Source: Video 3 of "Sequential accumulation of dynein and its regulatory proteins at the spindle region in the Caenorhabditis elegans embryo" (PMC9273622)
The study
The authors film dynein and its regulatory proteins in early C. elegans embryos, and ask where and when each is found in the nuclear/spindle region around nuclear envelope breakdown (NEBD) in mitosis.

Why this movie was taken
Dextrans are polymers not expected to interact specifically with molecules in the cell. Dextrans of different molecular weights were used to test whether molecular size affects the behaviour of a molecule around NEBD. They were injected into the gonad of adult worms and taken into embryos as oocytes formed. Three rows, labelled 40k, 70k and 150k (dextran molecular weight). Left column: fluorescent dextran. Right column: the histone HIS-58, fluorescently tagged, which marks chromosomes and also free histone in the nucleus; the paper uses loss of the free histone signal to time NEBD. Both columns are shown in grey; the fluorophores are not stated for this movie. Spinning-disk confocal. Playback is 100 times real time; the general methods give 10 s between images. No clock or scale bar is visible in the two frames supplied.

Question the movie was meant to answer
How is dextran of each size distributed between cytoplasm and nuclear region over time, and does this differ with molecular weight?

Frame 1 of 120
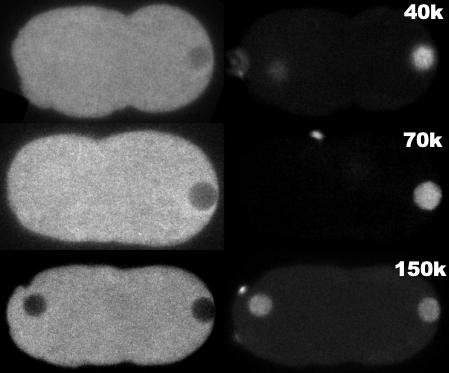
These are three one-cell *C. elegans* embryos, each carrying dextran loaded while the oocyte formed in the injected gonad. After fertilisation, the egg and sperm chromatin each build a pronucleus with its own envelope. The two normally migrate together, and the envelopes become permeable around NEBD as the first spindle forms. Until then, nuclear pores pass small molecules freely but increasingly hold back larger inert ones, while histones are actively imported. The experiment asks how far each dextran is kept out, and whether size alters its entry once the barrier fails.

All three embryos are in pronuclear stage, well before NEBD: HIS-58 fills round pronuclei, and the cortex is indented at mid-length, probably the pseudocleavage furrow. The pronucleus at the pole far from the polar bodies in the 40k and 150k embryos is probably the sperm-derived one. Its partner is in focus only in the 150k embryo; it is blurred in the 40k one, and a very faint haze in the 70k embryo may be it. Bright HIS-58 spots at the embryo edge are probably polar bodies.

Dextran fills the cytoplasm but is depleted from the pronuclei, slightly at 40k, more at 70k and most at 150k, as expected for intact pores. Out-of-focus cytoplasm may weaken the apparent 40k exclusion.

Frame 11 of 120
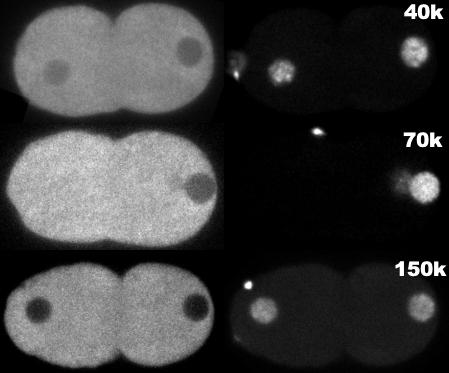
The embryos are moving from pseudocleavage towards pronuclear meeting, with the 70k embryo furthest along. Its faint HIS-58 haze, now better supported as the oocyte pronucleus, drifts and then speeds up towards the sperm pronucleus, ending alongside it, although it is still out of focus and contact is uncertain. In other work, dynein on the oocyte pronucleus drives this run along microtubules from the sperm centrosomes; neither is labelled here. In the 40k and 150k embryos the pronuclei are still far apart, and the furrow deepens, probably through anterior actomyosin contraction.

The pronuclei enlarge modestly, probably through continued import, while HIS-58 becomes grainier, consistent with chromosomes beginning to condense. This is clearest at 40k, though sharper focus contributes.

All in-focus pronuclei still exclude dextran, so growth has not breached the barrier. As the 40k oocyte pronucleus comes into focus, its exclusion becomes visible, supporting the idea that blur hid part of it. Exclusion remains strongest at 150k.

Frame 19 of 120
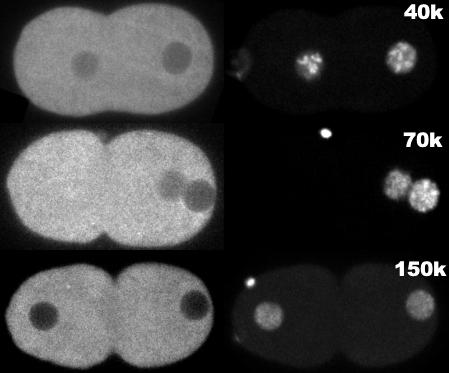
The 40k embryo is now probably the furthest along in the cell cycle: its HIS-58 resolves into distinct clumps as chromosomes condense, most clearly in the oocyte pronucleus, and its pseudocleavage furrow relaxes. That pronucleus advances towards the embryo centre, while the sperm pronucleus leaves the posterior cortex to meet it. Dynein-driven movement along sperm-aster microtubules probably accounts for the first; the second probably reflects centring forces on the asters.

In the 70k embryo, the oocyte pronucleus comes into focus beside its partner, excluding dextran too, so the two envelopes now appear to touch. My earlier "furthest along" holds only for position: its chromatin is less condensed and its furrow is still deepening. Its polar body lies near mid-length, so the oocyte pronucleus may simply have started closer. The 150k pronuclei barely move and condense little.

Every pronucleus still excludes dextran, least at 40k and most at 150k, so condensation begins with the barrier intact.

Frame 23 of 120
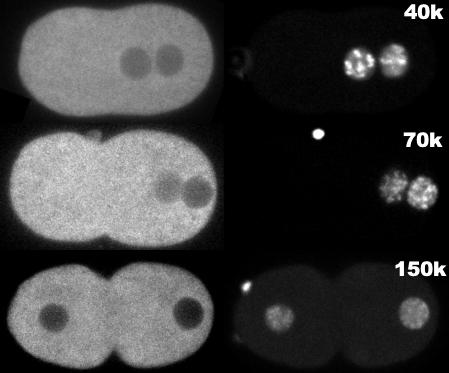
The 40k pronuclei complete most of their approach, with the oocyte pronucleus covering nearly all the distance and moving faster in the second half of the run. The sperm pronucleus moves only a little to meet it, and a narrow gap remains in the posterior half. This acceleration fits the oocyte pronucleus being pulled by dynein as it engages more sperm-aster microtubules, though neither is labelled. Its HIS-58 now forms separate thick clumps, many near the nuclear edge, and the pseudocleavage furrow has almost flattened.

In the 70k embryo, the pronuclei stay side by side while HIS-58 resolves into finer clumps, and the furrow begins to relax on the side away from the polar body. The 150k oocyte pronucleus starts inward and its partner edges off the cortex, with little further condensation.

Diffuse HIS-58 remains between the 40k clumps and every pronucleus still excludes dextran, so neither migration nor condensation has opened the envelope. The slightly weaker exclusion in the 150k oocyte pronucleus is probably a focus change.

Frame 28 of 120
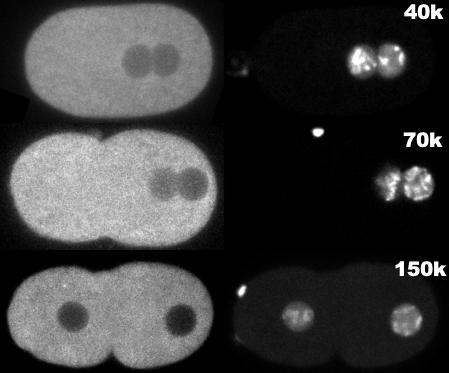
The 40k pronuclei meet: the remaining gap closes early in the interval as the oocyte pronucleus finishes its run while the sperm pronucleus stays almost still. They then stay pressed together and begin to edge forward. The oocyte pronucleus's HIS-58 clumps gather into larger masses while its partner keeps a few clumps near the edge, and the pseudocleavage furrow disappears.

The 70k pair leaves the posterior cortex and settles in line with the embryo's long axis, probably drawn inward by the sperm asters. Centrosomes normally sit at the junction between joined pronuclei, so this alignment would place them crosswise and is not yet the rotation that sets up the spindle. Chromatin in the oocyte pronucleus is brightest on the side facing its partner, though its dextran-excluding outline stays round; a tilted focal plane could contribute.

The 150k oocyte pronucleus advances steadily as chromatin in both pronuclei coarsens and the furrow relaxes on the polar-body side. Its exclusion weakens as HIS-58 blurs, then recovers, supporting a focus change rather than leakage.

Diffuse HIS-58 and dextran exclusion both persist in the joined 40k pronuclei, so meeting does not itself open the barrier.

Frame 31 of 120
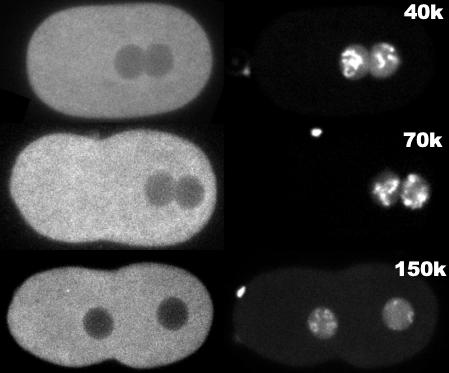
The 150k oocyte pronucleus enters the fast phase of its run, covering more ground at each step, passing the embryo's middle and closing much of the gap to its partner. The sperm pronucleus moves forward less. This repeats the 40k embryo's acceleration and again fits increasing dynein-driven pulling on sperm-aster microtubules. Meanwhile the pseudocleavage furrow slackens sharply here and further in the 70k embryo, probably as cortical actomyosin contraction subsides.

The joined 40k and 70k pairs creep anteriorly, consistent with aster centring. HIS-58 forms thicker, bent strands in the 40k sperm pronucleus and coarser clumps in both 70k pronuclei, so condensation advances. In the 70k oocyte pronucleus, chromatin now spreads away from the partner-facing side as its dextran exclusion sharpens, supporting the focal-plane explanation for the earlier asymmetry. The 150k oocyte pronucleus develops discrete clumps, while its partner's smoother interior may reflect focus.

All six pronuclei still exclude dextran, and diffuse HIS-58 persists at 40k, so NEBD has not begun.

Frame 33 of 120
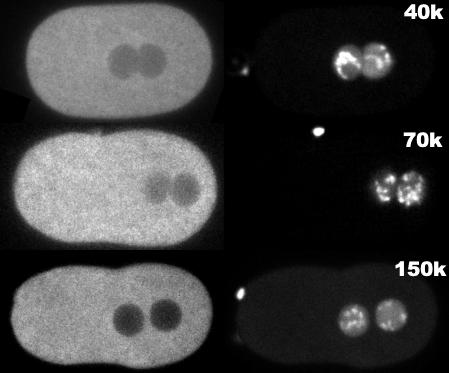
The 150k pronuclei nearly meet, leaving only a narrow gap in the posterior half. The oocyte pronucleus again covers most of the distance, with a slightly shorter second step, while its partner advances modestly. Dynein-driven pulling along sperm-aster microtubules remains the likely cause, though neither is labelled. HIS-58 clumps now dot the sperm pronucleus's rim around a smooth interior at full diameter, so that smoothness is probably peripheral chromatin rather than the focus effect I suggested.

The joined 40k pair keeps creeping toward the embryo's centre, consistent with aster centring. Chromatin in its oocyte pronucleus gathers along the envelope, leaving a chromatin-poor pocket. The pseudocleavage furrow nearly flattens at 70k and softens further at 150k.

The 70k oocyte pronucleus excludes dextran less clearly, but its HIS-58 outline also shrinks and its partner stays dark, which favours it leaving the focal plane over leakage. Exclusion persists in all six pronuclei, and diffuse HIS-58 remains at 40k and 150k, so there is no sign of NEBD.

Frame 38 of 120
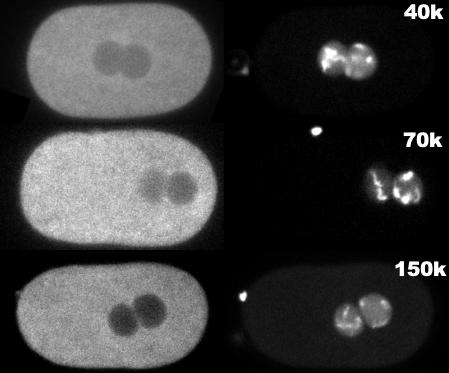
The 150k pronuclei meet: the last gap closes early in the interval, the oocyte pronucleus first finishing its run and the sperm pronucleus then moving forward into contact. The pair then stays together and tilts oblique to the long axis. Centrosomes normally lie at the pronuclear junction, so this tilt is probably the start of the rotation that will bring them onto the long axis for the spindle. HIS-58 in the oocyte pronucleus begins to form short threads, while its partner keeps rim clumps around a diffuse interior. The furrow has now smoothed out at 70k and 150k.

The 40k pair creeps steadily forward and is now almost at the embryo's centre, consistent with aster centring. The 70k pair stays posterior, yet its chromatin condenses further, from many clumps into a few thick, rod-like masses around the sperm pronucleus and a bent strand on the partner-facing side of the oocyte pronucleus. Condensation is therefore not waiting for centring. That one-sidedness has returned, but the oocyte pronucleus remains blurred, so focus may contribute.

All six pronuclei still exclude dextran. Exclusion softens slightly in both 40k pronuclei as they centre, but their diffuse HIS-58 remains clear, as it does at 150k, so there is no sure sign that the barrier is failing.

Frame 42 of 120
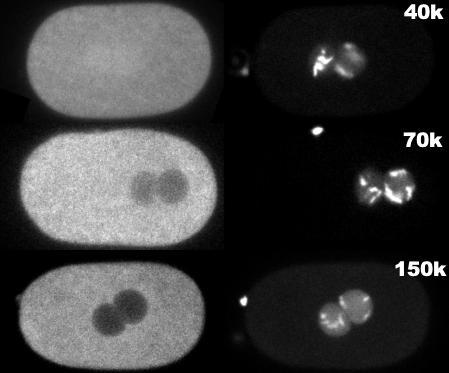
The 40k embryo begins NEBD: its envelopes lose their barrier to dextran progressively rather than at a stroke. Exclusion fades in both pronuclei together, from about 0.8 of the cytoplasmic level to parity over roughly 30 s and faster at each step, as if pores were losing selectivity one after another. By the end dextran stands about 15% above the surrounding cytoplasm, so it is already doing more than equalising. Free HIS-58 starts to fall as dextran pours in and about half is gone from the sperm pronucleus by the end; it also fades around the oocyte pronucleus's rod-like chromosomes. The two pronuclei fill in step, so the haze left in the blurred sperm pronucleus is unlikely to mean that its envelope opens later; some histone probably leaves slowly because it binds chromatin.

The 70k and 150k pairs creep anteriorly, consistent with aster centring, and still exclude dextran. Since diffuse HIS-58 also persists there, this reflects earlier cell-cycle stage, not yet a size effect. The 150k pair tilts further, as expected if rotation has started.

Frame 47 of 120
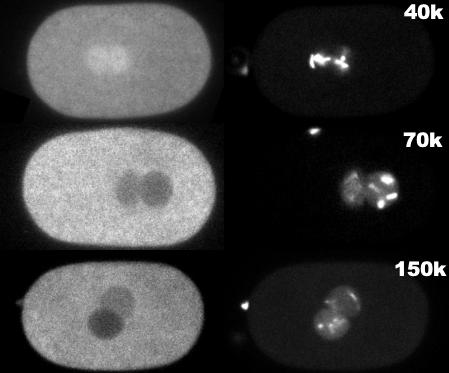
In the 40k embryo, dextran keeps rising in the opened nuclei to about 1.3 times the surrounding cytoplasm. Enrichment builds mostly over the first two imaging intervals, then plateaus, and its two lobes match the former pronuclei. Simple mixing would only equalise the compartments, so this region probably offers more accessible fluid volume because yolk granules and other organelles are kept out by remnant envelope and ER membranes. That explanation was proposed for free tubulin and inert GFP tetramers in C. elegans oocytes (PMC11222656). Free HIS-58 clears from the sperm side too, and the two chromosome sets draw inward, probably captured by spindle microtubules.

The 150k pair turns more transverse to the long axis, supporting rotation, and its sperm pronucleus begins NEBD. Dextran inside it climbs from about 0.4 to nearly 0.8 of the cytoplasmic level while free HIS-58 falls by about half. For most of this rise the dextran-poor disc keeps its full size and sharp edge, so leakage fits better than tilt out of focus. The oocyte pronucleus hardly leaks until the end of the interval, so the two envelopes appear to open separately.

The 70k pair continues anteriorly and its sperm chromosomes shorten into thick rods, while both nuclei still exclude dextran and keep diffuse HIS-58.

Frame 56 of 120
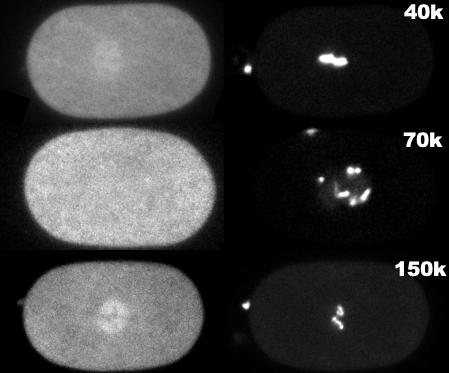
The 150k embryo completes NEBD, and even the largest dextran enters and then exceeds its cytoplasmic level, reaching about 1.4 times it, as also happened at 40k. The sperm pronucleus equalises first and passes the cytoplasmic level while its partner still excludes dextran; the partner follows about 20 s later. An excess beside an exclusion cannot come from defocus, so the two envelopes did open separately. Free HIS-58 leaves each pronucleus while dextran enters, with roughly a third remaining when dextran equalises. Both lobes become enriched and draw together, but a thin dextran-poor line stays between them, probably the facing remnants of the two envelopes, which in other work persist until a gap opens as chromosomes align (PMC7544505). Chromosomes congress into a narrow array across the long axis, probably under spindle microtubules, and their volume probably makes a second dextran-poor line that crosses the first.

The 70k pair nears the embryo's centre, then loses exclusion from both pronuclei over about the last 50 s as free HIS-58 drains, leaving a faint haze around rod-like chromosomes. Enrichment is not yet visible, perhaps because opening is so recent.

The 40k chromosome sets merge into one compact bar along the long axis, implying a still-transverse spindle. Its enrichment fades and narrows into an oval across that bar, probably following the spindle's shape. Size up to 150k thus prevents neither entry nor enrichment.

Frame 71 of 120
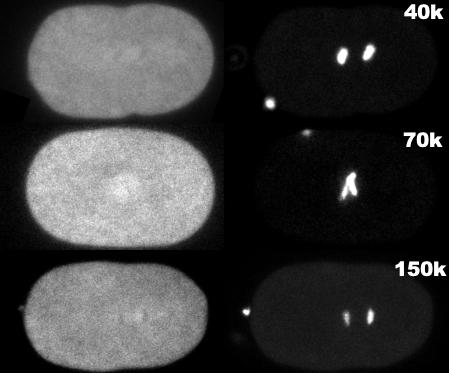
The 40k and 150k embryos enter anaphase, and both lose most of their dextran enrichment as they do. The 40k chromosome bar first swings from the long axis to an oblique angle and shifts posteriorly, so its spindle probably aligns late, pulled by cortical dynein. Its sister sets then separate, with 150k following slightly later, and furrows begin at mid-length, starting cytokinesis. A faint dextran patch remains between the separating sets in each embryo. Since remnant envelope and ER surround the *C. elegans* spindle until anaphase in other work, their breakdown or reshaping probably lets organelles return and removes the extra accessible volume.

The 70k embryo develops its enrichment soon after NEBD, supporting recency as the reason it was missing before. Its scattered chromosomes gather into a compact mass whose V shape probably reflects incomplete alignment or a tilted plate rather than anaphase. Its enrichment shrinks but persists, so all three sizes accumulate, and loss tracks mitotic stage more than size.

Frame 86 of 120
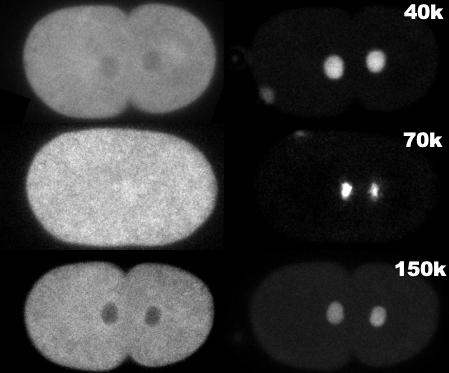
The 40k and 150k embryos pass through telophase and rebuild nuclei that exclude dextran, most strongly at 150k. The exclusion begins as narrow bars matching the separating chromosomes, so compact chromatin could explain it at first. It then persists and deepens as HIS-58 spreads into smooth, rounder, expanding nuclei, implying that new envelopes have sealed and growth depends on selective import through pores. Chromatin decondenses while furrows cut inward behind the nuclei, probably driven by a contractile actomyosin ring, though the daughters still appear connected. At 40k, faint dextran-rich zones on the nuclei's outer sides probably mark centrosomal regions with fewer organelles.

The 70k chromosomes first tighten from the V into a plate, supporting incomplete alignment, then split rapidly in anaphase before separation slows. Dextran enrichment fades through late metaphase and anaphase to a faint patch between the sets, without reformed nuclei or a clear furrow. Loss therefore again follows mitotic stage, whereas size grades exclusion by closed nuclei.

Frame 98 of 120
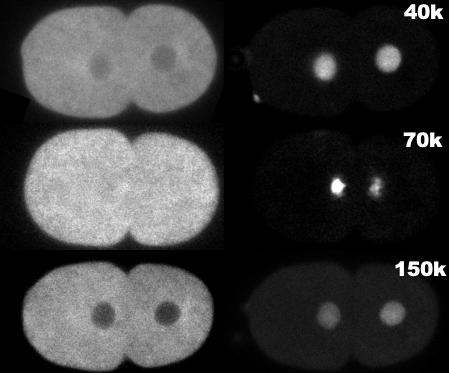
The 40k and 150k daughter nuclei grow steadily and move apart toward the centres of their cells, the posterior nucleus travelling farther in each embryo, probably carried by astral microtubules. HIS-58 stays smooth and rounds out while dextran remains excluded, most strongly at 150k, so the rebuilt envelopes hold as import probably drives their expansion. The furrows barely change in outline. Since a thin membrane between dextran-filled cells could go unseen, I was wrong to infer that the daughters were still connected.

The 70k embryo starts cytokinesis early in the interval, and its furrow deepens from both sides while its chromosome sets separate slowly. The anterior set stays compact and the posterior one becomes dimmer and patchier, either early decondensation or a focus change. No round nucleus or clear dextran exclusion appears, although the other embryos already had both at similar furrow depth. Nuclear rebuilding therefore seems to lag furrowing here; one embryo cannot tie that to dextran size.

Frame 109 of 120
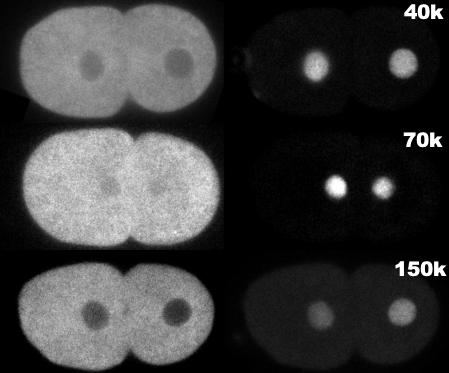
The 70k embryo now rebuilds its nuclei, completing the sequence already seen at 40k and 150k. Its posterior chromosome set first becomes brighter and more compact, so the patchiness I considered early decondensation was probably a focus change. HIS-58 in both sets then spreads into smooth, rounder bodies, and faint dextran-poor patches appear at the same places. Compact chromatin could cause the first of these, but they strengthen as chromatin decondenses, suggesting that envelopes have sealed and import is beginning to swell the nuclei. The weak contrast at 70k need not contradict size-graded exclusion: these nuclei are younger and smaller, so surrounding cytoplasm dilutes it more.

The 40k and 150k nuclei enlarge modestly and keep separating, the posterior one again moving slightly farther, probably through astral microtubule forces. Exclusion persists, still strongest at 150k; fluctuations in the anterior 150k nucleus accompany HIS-58 dimming, favouring focus drift over leakage. The cleavage furrows change little in outline, so these transitions now proceed mainly inside the daughters.

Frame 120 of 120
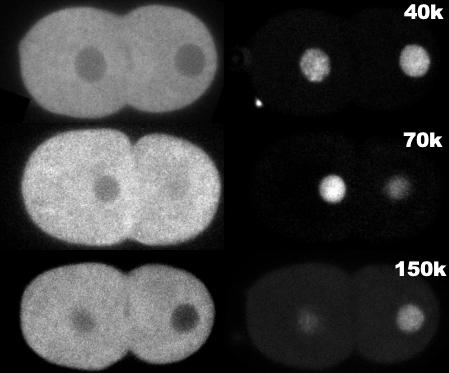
The 40k daughter nuclei are probably starting prophase of the second division. HIS-58 becomes grainier, most clearly in the larger anterior cell, as expected because that cell divides first in normal embryos. Focus fluctuates, but the texture coarsens even between comparably sharp views. Both nuclei also enlarge and still exclude dextran, so condensation again begins behind a closed envelope.

The 70k anterior nucleus swells and its exclusion deepens, supporting my explanation that youth and small size weakened the earlier contrast. Its sister moves posteriorly while HIS-58 dims and blurs, so its weak exclusion probably reflects defocus.

The 150k anterior nucleus loses exclusion and HIS-58 gradually as its outline shrinks. Without condensed chromosomes or dextran enrichment, drift out of focus is likelier than NEBD; its sister still excludes strongly. A faint dextran-poor trace between the 40k and 150k daughters probably marks the dividing membranes.

Exclusion is strongest in the 150k posterior nucleus, yet the 40k posterior nucleus now excludes at least as well as the younger 70k ones. Nuclear age and focus therefore blur any ranking by size here.

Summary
Each one-cell embryo brings two pronuclei together, opens their envelopes for mitosis, then rebuilds a closed nucleus in each daughter. Closed nuclei exclude dextran, probably because pores restrict large inert molecules. Times assume 10 s per frame. Pronuclei meet by about 3 min at 70k (already side by side), 4 min at 40k and 6 min at 150k, probably drawn by dynein along sperm-aster microtubules. Chromosomes condense behind intact barriers.

At NEBD dextran reaches its cytoplasmic level near 7 min at 40k, 8 min at 150k (sperm pronucleus first) and 9 min at 70k, after exclusion has faded over roughly 30 to 50 s. It then exceeds that level, by about 1.3 to 1.4 times as displayed. Enrichment shrinks around the spindle and mostly disappears by anaphase, which begins near 10 min at 40k, 11 min at 150k and 13 min at 70k. Telophase nuclei exclude dextran again by about 14 min at 40k and 150k, and by 18 min at 70k, enlarging as furrows divide the cells. Near 20 min, 40k chromatin probably begins condensing for the next division.

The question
Dextran of every size is kept out of closed pronuclei, enters at NEBD, becomes enriched in the nuclear/spindle region, loses most enrichment by anaphase and is excluded again from rebuilt nuclei. Entry and accumulation occur at all sizes (40k by frame 47, 150k by 56, 70k visible at 71), and their timing follows mitotic stage.

Size appears to grade the exclusion: weakest at 40k, strongest at 150k (frames 1, 28). Part of that may be display, because the background around the 150k embryo is black whereas the other two keep a faint halo, which deepens contrast at 150k. Judged against each embryo's own later enrichment, exclusion at 40k is about half that at 70k, while 70k and 150k are similar. That comparison assumes equal enrichment at all sizes.

The movie answers the distribution question clearly and the size question partly. One embryo per size, differing focus and brightness, and no calibrated intensities prevent comparing amounts or entry rates.

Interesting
1. Inert dextran exceeds its cytoplasmic level after NEBD. Organelle exclusion probably leaves more accessible fluid there, as proposed for tubulin-sized molecules in C. elegans oocytes (PMC11222656), so enrichment of a protein need not mean specific binding. The enrichment is certain, the cause moderately so. Test by imaging dextran with yolk and ER markers, and after disrupting ER or spindle microtubules.

2. The two pronuclei can behave as separate compartments. The 150k sperm pronucleus fills about 20 s before its partner, and a dextran-poor line divides the enriched lobes afterwards, probably the facing envelope remnants. The asynchrony is well supported, because the pronucleus kept a sharp, full-sized outline while it began filling and exceeded cytoplasm while its partner still excluded dextran; the 40k and 70k pairs filled nearly in step. Free HIS-58 leaves while dextran enters, so its loss is a fair clock for barrier failure, although some remains when dextran has equalised. Test with fast volumetric imaging of dextran, HIS-58 and an envelope marker.

3. Dextran-poor zones first match compact telophase chromatin, then expand with the nuclei. Chromatin may displace cytoplasm before sealing, with import diluting any remainder. This is tentative. Test by timing dextran against envelope markers, and by blocking import at mitotic exit.

